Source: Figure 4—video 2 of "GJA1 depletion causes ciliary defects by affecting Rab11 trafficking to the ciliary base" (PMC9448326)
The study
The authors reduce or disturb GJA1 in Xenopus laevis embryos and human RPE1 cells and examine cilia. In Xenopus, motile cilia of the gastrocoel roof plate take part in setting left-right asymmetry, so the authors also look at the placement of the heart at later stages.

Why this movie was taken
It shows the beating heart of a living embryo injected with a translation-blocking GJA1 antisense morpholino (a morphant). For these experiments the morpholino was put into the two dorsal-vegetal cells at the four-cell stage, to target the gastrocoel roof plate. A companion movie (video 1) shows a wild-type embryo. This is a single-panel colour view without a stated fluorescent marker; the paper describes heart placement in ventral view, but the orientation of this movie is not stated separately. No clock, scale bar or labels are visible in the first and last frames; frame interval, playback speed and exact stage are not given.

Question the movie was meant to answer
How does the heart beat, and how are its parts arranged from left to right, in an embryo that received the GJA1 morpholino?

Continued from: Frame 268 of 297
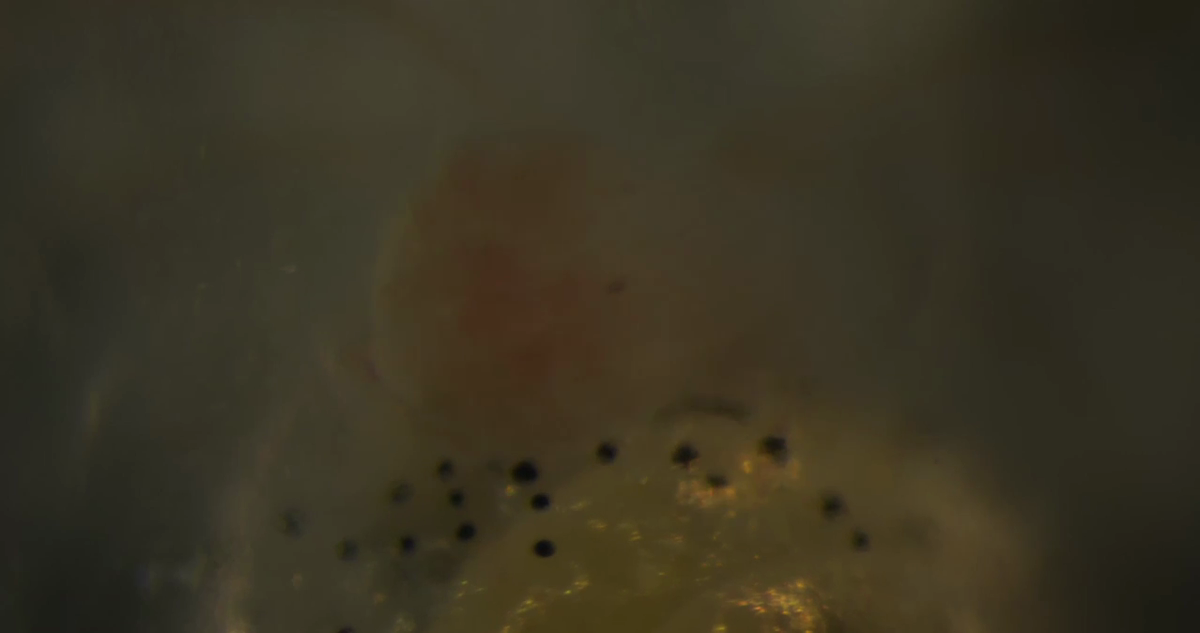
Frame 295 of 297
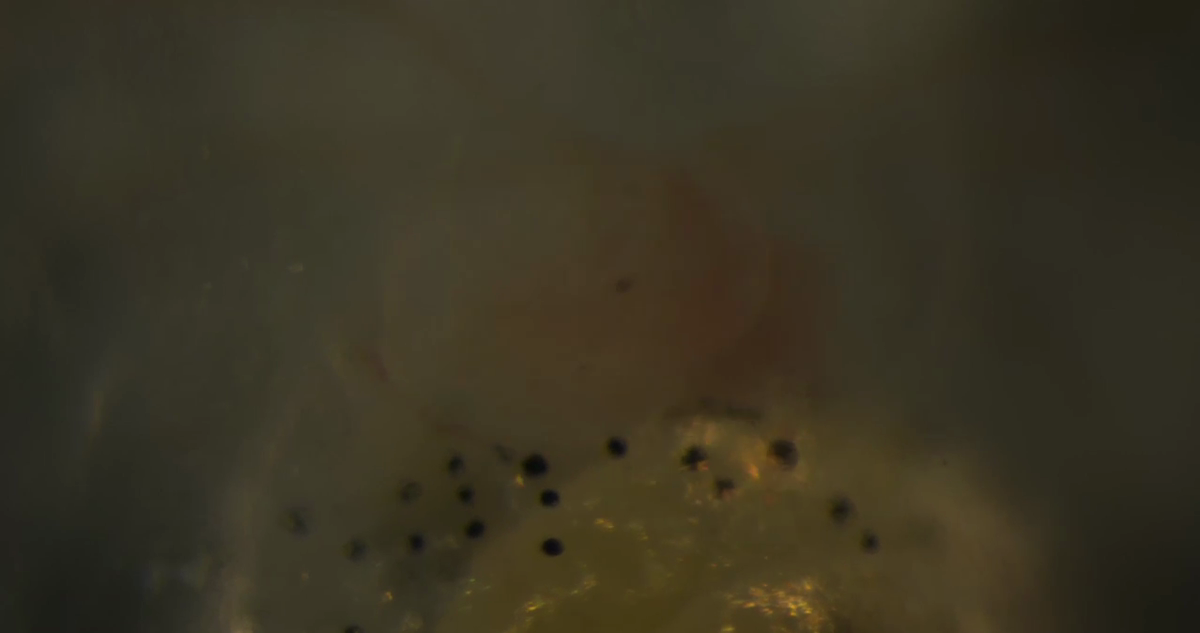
The heart is at end-systole, with the ventricle nearly empty except for blood at its rear, while blood across the midline remains dense in the outer part near the gut. After 27 frames this is the phase expected at the steady 15-frame beat, and the last cycle again takes 15 frames, so pacemaking held to the end of the recording.

In that cycle the ventricle refilled almost completely between two neighbouring images, was full in the next, and ejected over the following two. The quick surge again fits atrial contraction into relaxed muscle. A faint blood tint returned across the midline before the ventricle visibly shrank. It lay in the tapered part while the outer part did not darken, so it was probably the first blood entering the outflow tract. The tapered part then darkened sharply during ejection, as outflow tract should, though overlap in depth keeps that label provisional.

This morphant therefore beats regularly and ejects strongly, with the ventricle fixed on the side opposite to the wild-type embryo's. If both views are ventral and unmirrored, the ventricle lies on the animal's right, consistent with reversed looping, but one embryo cannot establish the cause.

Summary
The heart moves blood by alternately filling and emptying chambers. In a working heart, pacemaker cells start each beat and gap junctions carry it through the muscle. The ventricle is full at frame 1, ejects over frames 4–9, begins refilling by frame 12 and is full again by frame 15. While it empties, blood fills a tapered part across the midline first, probably outflow tract, and then an outer part, probably atrium. The tapered part pales first as the ventricle begins to refill, and the outer part empties with the main surge. The cycle takes just under 15 frames, nearly 20 beats in all, with no dropped beat or slowing. The full ventricle's blood colour stays nearly constant to the end, and the nearly empty ventricle at frame 295 shows that strong ejection persists. The chambers keep their sides throughout, as expected if looping fixed them earlier. In Xenopus that direction depends on leftward ciliary flow and left-sided Nodal and Pitx2 (PMC12091873). Each real image is shown for about three frames, so only five images cover a beat: the order is clear, but the lengths of ejection and filling are not. Real time is unknown, so beats per minute cannot be given.

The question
The heart beats regularly, with ventricle and opposite compartments filling in alternation (frames 1–16, repeated through frame 295). The ventricle lies on one side (frames 1, 61, 211), and the presumed outflow tract and atrium lie across the midline (frames 9, 12, 295). In the wild-type movie, also framed with the head away from the gut, the large chamber and the pulsing outflow bulge are on the opposite sides, so this morphant's heart is its mirror image. The wild type also shows a greenish body, probably the gall bladder, on the outflow side; normal Xenopus tadpoles have the gall bladder and the heart's loop on the right (PMC3113753). That fits a ventral, unmirrored wild-type view. If this movie was taken the same way, the morphant's ventricle is on the animal's right and looping is reversed. The orientation is not stated, and one embryo cannot show how often this occurs, or that GJA1 loss caused it. The wild-type outflow pulses at a similar pace, about 16 frames per beat, but rates compare only if both movies play at the same speed.

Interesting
1. The heartbeat stays regular and forceful despite the morpholino. Cardiac muscle may have received little of it, or other connexins may suffice: in mouse embryos without connexin 43, ventricular conduction is normal at day 12.5, when connexin 40 is still abundant (PMC3694209). The regularity is clear, the explanation a guess. Lineage tracing, GJA1 staining of the heart and calcium imaging of conduction would test it.

2. The body wall over the gut moves with each beat: its melanophores slide 3–4% of the ventricle's width toward the opposite side and the head as the ventricle empties, and return as it fills (frames 1, 9 and 15). The flank and the tissue beside the heart stay still, so the whole animal is not moving. The heart probably tugs or presses on neighbouring tissue. I am confident of the movement, less of its cause; tracking pigment cells in wild-type and briefly arrested hearts would test it.

3. Blood persists at the ventricle's rear late in systole (frames 9 and 295) and is the first area to darken on refilling (frame 12). It could be residual volume, uneven contraction or atrium seen through the emptied ventricle. I am unsure which; optical sectioning with labelled blood and myocardium, compared with wild type, would decide.

